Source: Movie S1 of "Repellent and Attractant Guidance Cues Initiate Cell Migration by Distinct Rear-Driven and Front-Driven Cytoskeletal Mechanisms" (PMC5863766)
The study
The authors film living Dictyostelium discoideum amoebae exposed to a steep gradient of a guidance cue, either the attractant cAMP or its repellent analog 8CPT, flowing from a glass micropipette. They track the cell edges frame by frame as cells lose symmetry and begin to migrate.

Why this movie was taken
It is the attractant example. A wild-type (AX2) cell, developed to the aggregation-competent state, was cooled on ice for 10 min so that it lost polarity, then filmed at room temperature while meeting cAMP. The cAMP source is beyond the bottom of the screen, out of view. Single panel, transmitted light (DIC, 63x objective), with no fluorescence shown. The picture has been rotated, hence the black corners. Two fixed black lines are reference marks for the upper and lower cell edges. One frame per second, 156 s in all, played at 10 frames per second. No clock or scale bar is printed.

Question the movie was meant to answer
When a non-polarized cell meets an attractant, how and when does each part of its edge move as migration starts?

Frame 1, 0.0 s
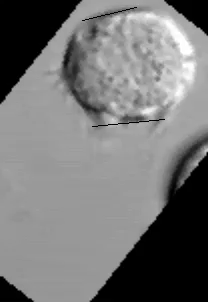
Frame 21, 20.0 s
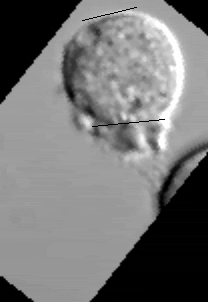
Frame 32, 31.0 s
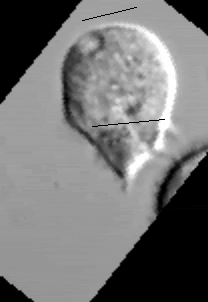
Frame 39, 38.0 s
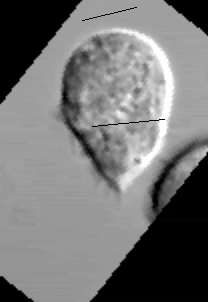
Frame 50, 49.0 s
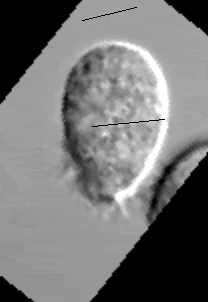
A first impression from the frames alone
A lateral flank, not the rear, is the first edge to retract. Seen: while the source-facing front grows, the neighbour-facing flank moves inward by several percent of the starting cell diameter, most clearly from about 9-20 s. Over the same time the rear moves only 2-3% and the opposite flank hardly moves. The cell starts wider across the gradient than along it, so early protrusion is accompanied by narrowing. Inference: the first contractile or passive response may be one-sided and lateral, supplying cytoplasm and membrane to the front before the rear is recruited. A front/rear analysis with two reference lines would miss this. Alternatives: an oblique gradient, relaxation of an initially oval cell, or the focus change at 11-13 s shifting the apparent bright edge.

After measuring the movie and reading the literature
One side of the amoeba retracts before its rear
In this one amoeba one side ends up pulled in by about 6-7% of the cell's width before the rear has moved, a sequence the authors already state in their movie legend, although a focus jump hides most of its timing.

The question was whether a side of this chilled amoeba, not its rear, is the first edge to pull in as it answers cAMP. Two tests the claim needs came out against it or cannot be run. Subtracting the motion shared by side and rear, they do not separate in the first ten frames (-4.4 against -3.4 px); the gap opens across a refocus between frames 11 and 15. And full-outline, fixed-focus tracking in many cells, with a myosin signal, cannot be done from these files.

What remains, in 1 of 1 cell here, is a net result. From frame 1 to 17 the right and upper-right margin moved in 7.5-9 px, about 6-7% of the width, while the rear at 70 degrees showed no net withdrawal and the left side hardly moved. The picture flashes out of focus at frame 12. The rear creeps in before that and springs back 5 px; the side does not spring back. In frames 14-17, after the flash, the side continues at -0.35 to -0.87 px/s while the rear holds, a clean lead of only 1-3 px. The rear follows from about 17 s. The front has already started by about frame 4, so it is not later.

The moving edge begins as a thin notched rim; the inner crest at 0 degrees barely moves. Withdrawal of a leftover side rim is my inference. The arc is less lateral than it looks: the needle is about 16 degrees off vertical, so the arc is 44-74 degrees from the true rear, and the neighbour faces a different stretch, near -37 degrees.

The other attractant movie gives a similar order in its one cell: a flank moves in 6-7 px of 60 by frame 9. Part of the rear also moves 2-3.6 px, a foot distorts the outline and the centroid is already shifting. The repellent movies give no clean control.

The source paper already reports the sequence. The Movie S1 legend says rear retraction occurs 'at one cell side ... then at the cell rear', both after front protrusion, and Fig 1C has a second rear arrow on the upper-right margin. Fig 1J plots one rear trace only; Figs 3A and 4 mark no flank. So the authors' tracking did not miss it, though their plot does not show it.

The mechanism is untested: no volume or myosin signal here, and in cAMP myosin II shows no rear bias at initial retraction. Limited searches found no study of flank-before-rear timing at onset. Low interest.

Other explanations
1) Focus/plane change produces most of the measured flank-rear difference: for, the difference opens between frames 11 and 15 and the rear rebounds 5 px; against, flank does not rebound, keeps moving in frames 14-17, and the authors report the same order. About 0.25.
2) Oblique gradient, 'flank' is really a rear quarter: arc is 44-74 deg from the true rear; does not explain why 70 deg waits. About 0.1 alone.
3) Active one-sided lateral contraction feeding the front: order fits; no myosin or volume signal here; paper finds no rear myosin II bias during initial rear retraction and motor-deficient cells still polarize in cAMP. About 0.1.
4) Passive narrowing at constant volume: would predict both sides moving in; left does not. About 0.05.

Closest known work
PMC5863766 (opened; source, nearest): same cell, same order, called part of rear retraction. Left over: only an angle-resolved measurement of it.
PMC3305346 (passages opened): Dictyostelium boundary motion kymographs, protrusions passing back along alternating sides; already migrating cells, not onset.
PMC4598863 (passages opened): rear formin cortex suppresses lateral protrusions; no flank-versus-rear timing.
PMC7465517 (abstract opening only): symmetry breaking and cortical inhibition of pseudopods.

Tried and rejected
DIC threshold segmentation merged halo, corners and neighbour. Dark-edge tracking at 100-130 and 150-170 deg locked onto reference lines or black corners. Texture registration unreliable. Front-edge tracking noisy; 285 deg caught the neighbour. In the frame differences for the first 60 frames, no repeat (zero change); the one outlier is the frame 11-13 focus jump. Stating that the flank leads the rear throughout frames 1-10 was dropped after a check.

